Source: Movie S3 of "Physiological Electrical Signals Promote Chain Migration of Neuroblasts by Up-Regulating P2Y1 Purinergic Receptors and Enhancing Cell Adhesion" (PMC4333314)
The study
The authors place neuronal precursor cells in shallow chambers on Matrigel-coated dishes, pass a small direct-current electric field (EF) through the medium, and follow the cells by time-lapse. They use mouse neurospheres and SH-SY5Y, a human neuroblastoma line that resembles immature sympathetic neuroblasts.

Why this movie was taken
From the file order and the text it belongs to the SH-SY5Y experiment, and the label "No EF" marks it as the untreated control; its partner is understood to be the movie with an EF of 50 mV/mm. The cells carry no stated fluorescent marker; the greyscale image looks like phase contrast (dark cells with bright halos), though the paper does not name the mode. Single panel, 24 frames. The methods give one image every 10 min; the total time of this movie is not stated, and no clock or scale bar is seen in the frames checked.

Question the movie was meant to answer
How do SH-SY5Y cells move, and what contacts do they make with each other, when no field is applied?

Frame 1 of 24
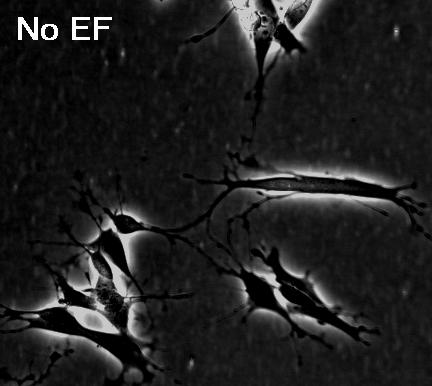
SH-SY5Y neuroblastoma cells behave like immature sympathetic neuroblasts: each has a compact body and thin neurites that explore, adhere and pull. In such cells generally, actin polymerisation pushes the growth-cone tips forward, microtubules stiffen the shafts behind them, integrins grip the laminin-rich Matrigel, and actomyosin contraction draws the body along behind an anchored process. A direct-current field could bias which process wins. Here that cue is absent, so direction should depend on internal fluctuations, the substrate and neighbours, and this control shows how much movement and contact those alone produce.

At the start the cells are well spread and already polarised, though not along one common axis. One cell is stretched into a long spindle with branched processes at both ends, suggesting adhesion and tension at opposite poles. A process joins it, or at least touches, a small cell at the edge of a dense cluster, while further fine neurites run toward a group of cells lying side by side. The cluster above extends a beaded process that nearly reaches the spindle. The cells therefore begin as a loose network rather than as isolated migrants. Phase contrast cannot tell true junctions from crossing neurites, and one frame cannot show which processes are growing or retracting.

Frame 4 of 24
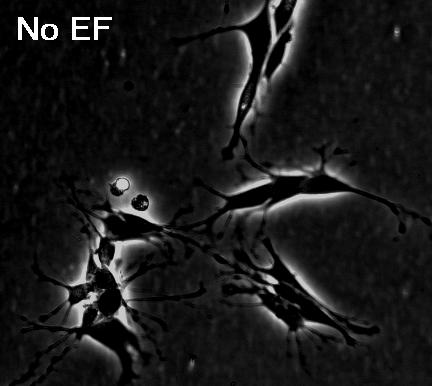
Tension is reorganising the network: cell bodies are drawn toward neighbours while their neurites stay spread on the Matrigel. The lower cluster tightens, its long flat cell at the base shortening and several bodies packing together as processes radiate outward. This fits actomyosin contraction, cell-cell adhesion and integrin-anchored neurites pulling against one another, though none is labelled here. The upper group instead sends a slender cell down the route its beaded process had occupied, stepwise across the frames, until its tip meets or overlaps a branch of the spindle cell. The earlier neurite probably served as a guide.

The spindle's body shortens and thickens away from its far end, leaving a long thin process still attached there, as expected when the rear adhesion holds. So without a field, cells move substantially, but toward different neighbours rather than along one axis. The small rounded bodies that appear and jump between frames look like loosely attached, perhaps dying, cells rather than crawling ones.

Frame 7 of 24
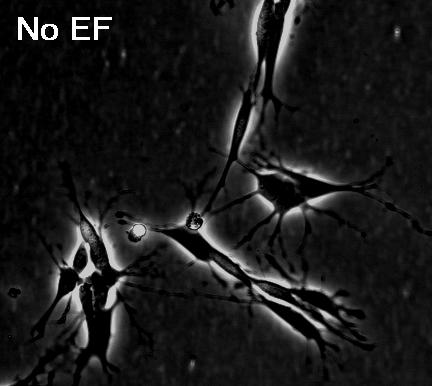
The cells are rewiring the network by following one another's processes, which turns loose contacts into a short chain. The cell that bridged the lower cluster and the spindle leaves the cluster, with a second body emerging alongside it. Both then slide toward the right-hand group until they line up end to end with it. This resembles the chain migration known in other neuroblasts (PMC12540379), with neighbours probably serving as the track through adhesion molecules such as NCAM or N-cadherin, which are not labelled here.

The slender cell's body moves clear of the upper group, trailing a thin link, and its leading process passes the spindle to reach the chain. Meanwhile the upper group's unpartnered side process thins and retracts, suggesting that contact helps stabilise neurites. However, neurites between the cluster and the right-hand group close their gap without pulling the cluster across, so contact alone does not dictate movement. The spindle shortens further and a narrow bright slit opens along its upper flank, setting a compact, multipolar body against a tapered one that keeps the long far process. The "spindle" was therefore probably two closely overlapped cells sliding past each other rather than one cell losing its axis; phase contrast cannot prove it. Without a field, polarity remains local and changeable.

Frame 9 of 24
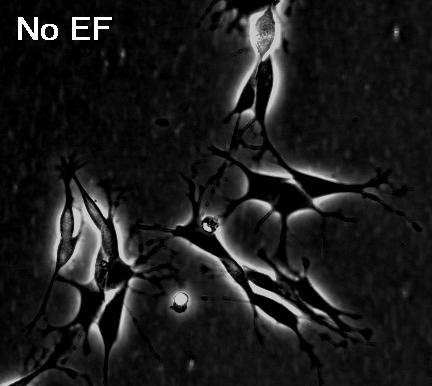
The cells now undo links as readily as they make them. The slender cell reverses: its body backs toward the upper group and shortens, while its leading process thins to a faint, beaded remnant, probably because the tip lost its grip and contraction pulled the body toward its remaining anchorage. The neurite bridging the cluster and the right-hand group also breaks, leaving a shrinking stub. Both losses weaken my earlier suggestion that contact stabilises neurites.

New links form meanwhile. A neighbouring upper cell extends a process down to the tapered cell of the former spindle, at the slit that separates it from its multipolar partner. That partner, in turn, sends a sturdier process down to the right-hand group; overlap or adhesion remains unresolved.

The lower cluster loosens, its tight packing proving temporary. Two bodies on its outer side separate and line up end to end, and their leading process converges with a neighbour's on one fan-shaped tip, perhaps a shared adhesive site. Without a field, reversal and partner exchange seem to be part of normal motility.

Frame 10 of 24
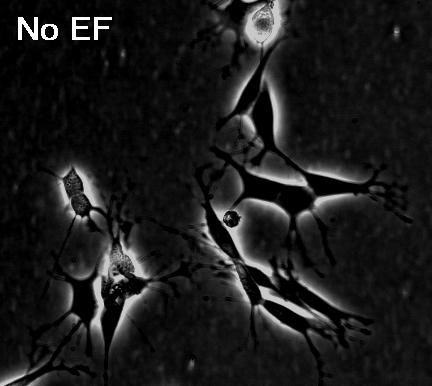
The cells resolve competing anchorages by releasing one end and contracting toward another. In the lower cluster, the two outer bodies shorten, round up and move to where the shared fan-shaped tip had been, leaving a thin trailing process. The neighbour's arm to that tip is gone and its body lies compact inside the cluster. Probably actomyosin tension pulled each toward whichever adhesion held, so the shared site was only temporary.

The cluster also rebuilds its lost reach: long processes now extend toward the right-hand chain. The chain's lead cell has meanwhile dropped its sideways process and narrowed into a spindle along its upward one. Fine strands along its flank could be its own retraction fibres or the arriving neurite tips, so contact is uncertain.

One upper cell's body separates from the rounded, strongly haloed cell behind it and shifts toward the central pair, with its process reaching the pair's tapered cell. The rounded cell has probably lifted partly off the Matrigel; contraction, stress or early mitotic rounding could each explain that. Without a field, nearby cells thus choose different directions.

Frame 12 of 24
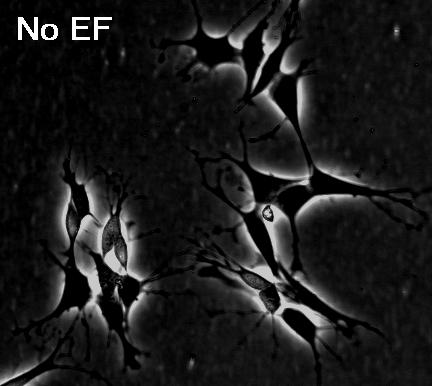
The upper cells pull back while holding their contacts, so the body and the link move independently. The cell joined to the tapered central cell, which had been advancing, now retreats; its process stretches into a thin strand and its side branch shortens. Probably the tip adhesion holds while contraction favours the rear. Where the rounded upper cell lay, flattened cells now fill the area. Their number does not clearly exceed what was there before, so respreading fits better than division, but the step is too coarse to trace each cell.

A second bright cleft now opens, this time within the multipolar body itself rather than along its old border with the tapered cell. The central group may therefore hold three closely apposed cells. Nothing here shows mitotic rounding of that body, so division is less likely.

The chain's lead cell slides alongside this group, while the cell behind it rounds up and fans fine processes toward neurites arriving from the lower cluster. In the cluster, the compact outer bodies re-elongate side by side, confirming that rounding was a reversible step in motility.

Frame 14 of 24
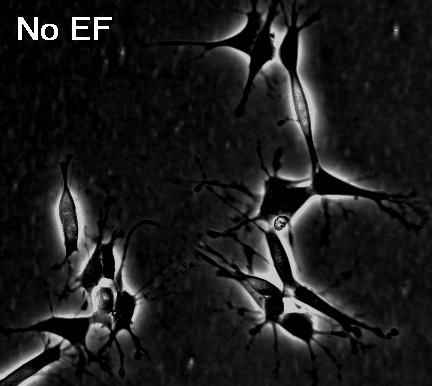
Releasing a rear adhesion turns one lower-cluster cell into a free migrant. It first trails a thin tail to the basal cell, then loses that link and draws its rear into a short stump; the basal cell contracts and respreads the opposite way. Probably the shared tether failed under tension. Only one body is evident where two lay, so the partner's fate is untraceable.

The remaining inner pair moves back into the cluster, where another body becomes compact and strongly haloed, suggesting that it has lifted partly off the Matrigel. Contraction, early mitotic rounding or stress could explain this; no division is visible. The neurites toward the right-hand chain thin to beaded remnants, losing that reach again.

Above, the retreating cell reverses: its body elongates into the strand toward the central group, with another cell behind it. The group's downward process retracts, and a triangular cell becomes distinct from the compact body beside it, supporting the multiple-cell reading.

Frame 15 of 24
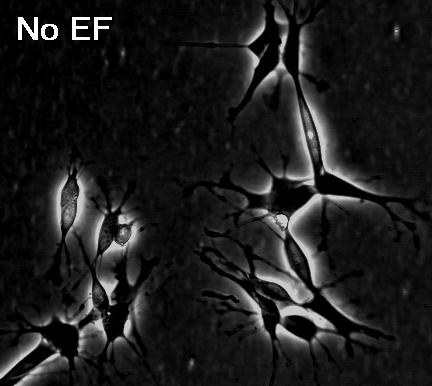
The lower cluster opens again as its cells exchange tight packing for spread, separate footholds. The compact, haloed body is gone, and a tapered cell with a long process lies nearly where it was, so it most likely respread. About four bodies are distinguishable here before and after, which gives no support to mitosis, although the step is too coarse to confirm each identity. Two bodies, probably the inner pair, now sit farther out, one elongated and fanning processes, the other small and rounded. Their neighbour sends broad arms outward, while the basal cell contracts into a compact, multipolar form joined by a narrow bridge.

The free migrant moves its body into its leading process although the tip hardly advances, and a thin, forked tail forms behind. This resembles the two-step movement of migrating neurons, in which tension along the leading process, actomyosin and dynein bring the soma and nucleus forward (PMC7490296).

Above, the slender cell's body likewise slides along its strand toward the triangular cell. The neighbouring upper cell pulls in its spread flank faster than its side process lets go, so that process is left long, thin and straight, as expected of an anchored neurite under tension.

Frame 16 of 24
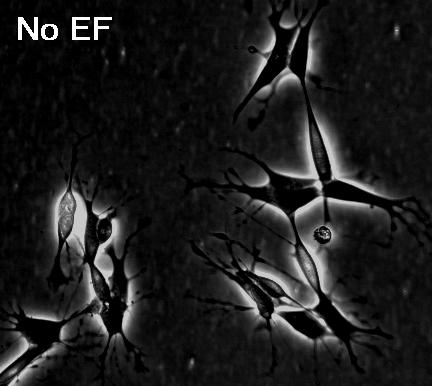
The lower cluster draws back into a column as its cells trade spread arms for contact along their sides and ends. The inner pair swings toward the free migrant: the elongated body flattens and meets the tapered cell end to end, while its small partner loses brightness, probably by spreading. Their neighbour narrows its broad arms into a longer main process. The basal cell shifts outward and its bridge stretches without breaking, so that link is bearing tension.

The free migrant uncouples tip from body: its leading process extends well ahead as a thin neurite, yet the body slips back toward the fan-shaped rear foothold, so the body's earlier advance was not sustained. A waist now divides its body, so my "one body" reading may have hidden the missing partner; a constricted single cell remains possible.

Above, the upper cell's long side process collapses to a short, bulb-tipped stub. The slender cell's body slides up against the central group where the triangular cell meets its neighbour, and its tip appears to run on through a now brighter gap as a thin process. A process already hung below that seam in the two preceding frames, so the crossing may be older, or that process may belong to the triangular cell. Reach and body movement remain separately controlled without a field.

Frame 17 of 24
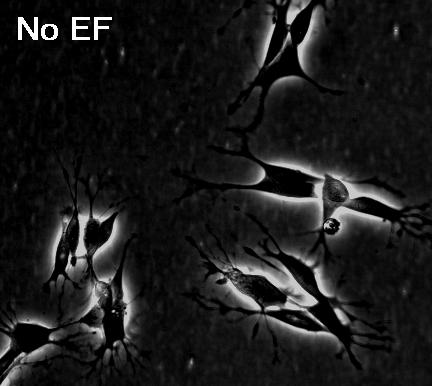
The slender cell completes a two-step move: having already threaded a thin process through the contact between its central neighbours, it lets go of the upper group and brings its body down into that gap. The body shortens from a spindle to a teardrop, as expected when a rear tether fails under tension, while its leading process lengthens and forks at the tip. The neighbour on one side ends in a blunt edge behind a bright cleft, so the arrival probably helped loosen that contact.

Links are exchanged around it. The chain's lead cell loses its tie to the central group, flattening and turning its processes elsewhere, whereas an upper cell spreads into a triangle and sends an arm down to meet or overlap a central cell's branch.

The free migrant's waist resolves into two tapered outlines side by side near the rear foothold. This favours two closely packed cells over one constricted cell, although recent division cannot be excluded.

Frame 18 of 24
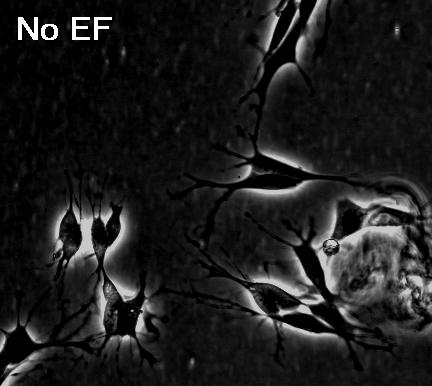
The central cells part company once the slender cell leaves the gap it had wedged open. It now appears as a darker, flatter triangle beyond the gap, probably because it has respread; the blunt-ended body it left behind tapers into two spindles lying side by side. Their long process extends past the triangle, and a new branch reaches down to meet or overlap a neurite of the right-hand chain. The upper cell's arm to this pair becomes straight while its side arm shortens, consistent with tension concentrating on the anchored link.

A chain neurite also reaches the lower cluster's edge, so that lost connection can re-form. The free migrant contracts into one oval body away from its rear foothold, so the two outlines I favoured last time are again uncertain.

The large blurred mass lies out of focus and arrived within one interval, so it is probably a drifting clump rather than a spreading cell; it hides the neighbouring process tips.

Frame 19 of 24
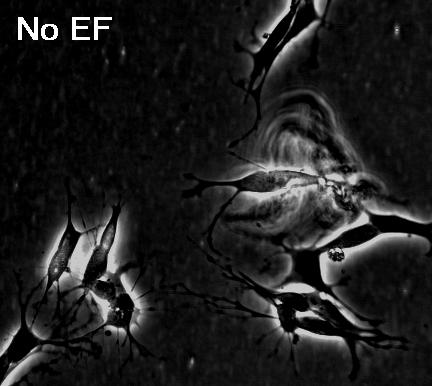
The cells swap a vertical link for a sideways one. The upper cell's arm lets go of the central pair: its bulbous tip now ends short, with only a thin strand across the gap, so the tension concentrated there probably peeled the adhesion. The chain's lead cell meanwhile withdraws its long upward branches, becomes squat, and meets or overlaps an elongated cell, probably the slender migrant stretched out from its triangle. That cell abuts another dark body, which may have been hidden by the clump. The central pair's branch still follows a chain neurite.

In the lower cluster, the free migrant and the inner pair slide back toward the base, their leading tips largely held while thin processes stretch behind. Their neighbours round up with short radial fibres, suggesting retraction, and leave only fine strands toward the chain neurite.

The blurred mass has shifted over the central cells, supporting drift. It now obscures one of the pair, so that cell's apparent loss cannot be read as departure or fusion.

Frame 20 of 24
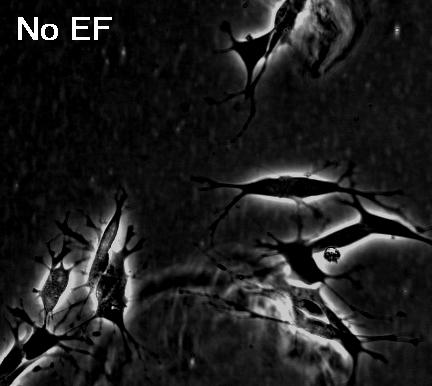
The central cells re-establish a vertical link, so the network rewires rather than breaking up. With the drifting mass gone from over them, a long spindle lies where the pair had been; it branches at its far end, and one branch meets or overlaps an arm from the dark body below. A fainter strand also runs down toward the squat lead cell. Some of these links may have existed unseen under the mass. Only one body outline is clear, so the pair may be overlapping, or one may have left.

The upper cell, having lost its anchorage, draws back and spreads into a triangle with a bulb-tipped side process, probably restoring adhesion nearer its body.

In the lower cluster, the rounded neighbours respread into a tall body beside the inner pair, so their retraction was reversible. The inner pair now forms one long taper, with a brighter outer part and a darker inner part, probably its two cells overlapping end to end. The free migrant shortens into an oval and replaces its long process with short branches, losing its axis. The mass now obscures the chain's neurites, so their contacts cannot be judged.

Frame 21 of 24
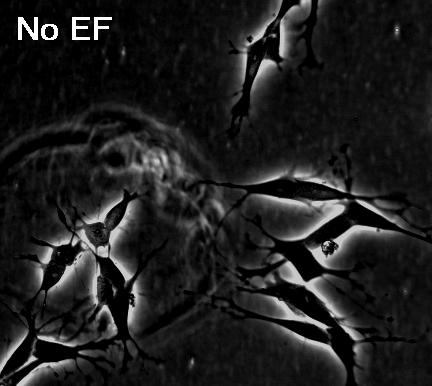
The lower cluster turns part of its column into outward movement. Where the inner pair lay overlapped along the tall body, two compact bodies now sit beyond its tip, tied back by fine strands across a bright gap. They are most simply that same pair, slid outward and drawn into separate outlines: two bodies were distinct there a few frames ago, and no rounded mitotic stage is visible, though an interval this coarse cannot exclude division. The free migrant moves up beside them, trailing a tail toward the base, so its loss of axis was brief. The basal cell sends a long arm to meet or overlap the tall body's foot.

With the drifting mass mostly gone from the chain, two elongated bodies converge there; one sends a fork-tipped neurite toward the cluster without visibly reaching it, although the edge of the mass still crosses that gap. The lead cell lengthens and loses its faint strand to the spindle, while the spindle's link to the dark body shortens until they abut, suggesting that contraction closed it.

The upper cell abandons its side process and fills its downward one, probably choosing one front over another.

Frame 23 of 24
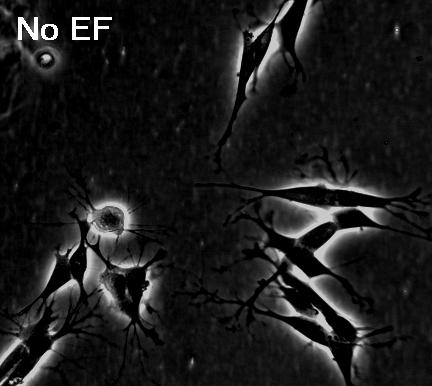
The lower cluster recoils from its outward extension. The two outer bodies first draw into one overlapping mass, then only one strongly haloed, rounded outline remains, with fine straight fibres radiating from it. These fibres probably mark old adhesions left as the cell contracted. Mitotic rounding now becomes a real possibility, as do contraction, stress or one cell lying over another; no division is visible. Beside it, the free migrant's outline resolves into two tapered bodies, restoring the two-cell reading, though one could be an outer cell that slid down. The tall body shortens into a broad, clefted pair, while the basal cell loses its arm to that pair's foot and fans out branches instead.

The upper cell sustains its chosen front, stretching its downward process into a thin neurite that stops just short of the spindle's. The dark central body shows a waist, so it probably comprises two cells. A chain neurite first closes almost the whole gap to the cluster's fibres, then its tip draws back while the shaft behind branches elaborately. Contact with the cluster stays unproven, and this neurite explores by repeated advance and withdrawal.

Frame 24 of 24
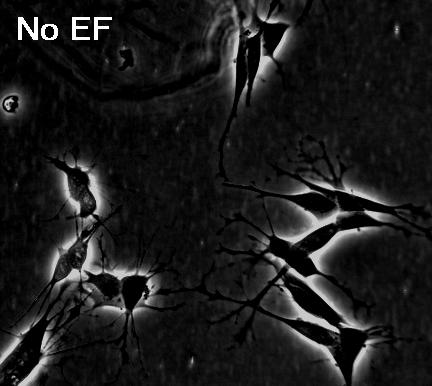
The network closes two of its open gaps as neurites meet across spaces that the cell bodies do not cross. The upper cell's downward process now meets or overlaps the spindle's tip, and a continuous neurite now joins the clefted pair to the chain neurite's branches. Part of that path was already covered by a branch from the chain, so which side closed the last gap is unclear. The spindle resolves into two staggered bodies, so the central pair was probably overlapping rather than reduced to one cell.

In the lower cluster, the haloed, rounded body becomes a two-lobed, elongated form farther out, tethered back by thin strands. Two bodies had merged there earlier, so overlapping cells re-emerging is the simplest reading; division remains possible. The two tapered bodies below pack together as contraction shortens them, while the clefted pair rounds into two abutting cells, still anchored by radial fibres.

Over the movie, the control cells stay active and sociable, but I see no shared direction: local adhesion and tension appear to set each move, and contacts are repeatedly made and lost.

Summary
SH-SY5Y cells extend neurites, anchor them, and let body and tip advance separately. Actin growth, integrin adhesion and actomyosin contraction probably drive this, though none is labelled. Times assume 10 min per frame; the true playback interval is unconfirmed.

At 0 min (frame 1) the cells form a loose network. By 30–60 min (frames 4–7) they pull toward neighbours, several line up end to end in a short chain, and the long spindle begins to resolve into apposed cells. From 80–90 min (frames 9–10) links break, bodies reverse and the lower cluster sends cells outward. Between 110 and 150 min (frames 12–16) one apparent migrant, possibly two cells, loses its tether to the base; a slender cell slides to the central group. It lies between two neighbours at 160 min (frame 17), and they are well apart by 170 min (frame 18). A drifting mass hides some contacts around 170–200 min (frames 18–21). By 230 min (frame 24) neurites again meet or overlap across two gaps, while bodies remain spread among several groups.

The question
The movie answers this partly. Without a field, cells move substantially but in stops, reversals and changes of axis, and I see no shared direction (compare frames 1, 10, 16 and 24). A whole-field motion estimate agrees: before the drifting mass arrives, its net drift averages about 6% of the typical local motion per interval. It mixes bodies with neurites and was no more directional in the companion EF movie, so it cannot test a field effect. The cells remain mostly in groups, touching neighbours along their sides, end to end and through long neurites, and these apparent contacts form and break repeatedly (made: frames 7, 17, 24; lost: frames 9, 14, 19). The motility is clear. Contact type is not, because phase contrast cannot separate junctions from overlap, and coarse intervals blur identities. I tracked no individual cells through the movie, the field is small, and only matched cell tracks from both movies could show a field effect.

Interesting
First, tips and bodies move independently: at frame 16 the left-hand migrant's process lengthens while its body slips back. This could mean that traction and nuclear movement are controlled separately, as in migrating neurons (PMC7490296). I am fairly confident of the pattern, not the mechanism. Labelling nuclei, centrosomes and adhesions, with blebbistatin or dynein inhibition, would test it.

Second, a slender cell's process appears to run between two neighbours (frame 16), its body follows, and they part (frames 17–18). Migrants might wedge contacts open, or exploit ones already failing: the seam was there before, and a process of uncertain owner hung below it from frame 14. This is one event, so confidence is low. Labelled N-cadherin, faster imaging and traction microscopy could show which comes first.

Third, two-lobed or paired bodies recur (lower cluster, frames 10, 12, 18 and 24; centre, frames 7, 18 and 24), and rounding and respreading interrupt movement in the lower cluster. They could be sister cells, adhesive partners or one constricted cell. No division is seen, although rounded, haloed cells at frames 10 and 23 leave it open. Confidence in pairing is moderate, in kinship low. Nuclear and membrane reporters with lineage tracking would decide.

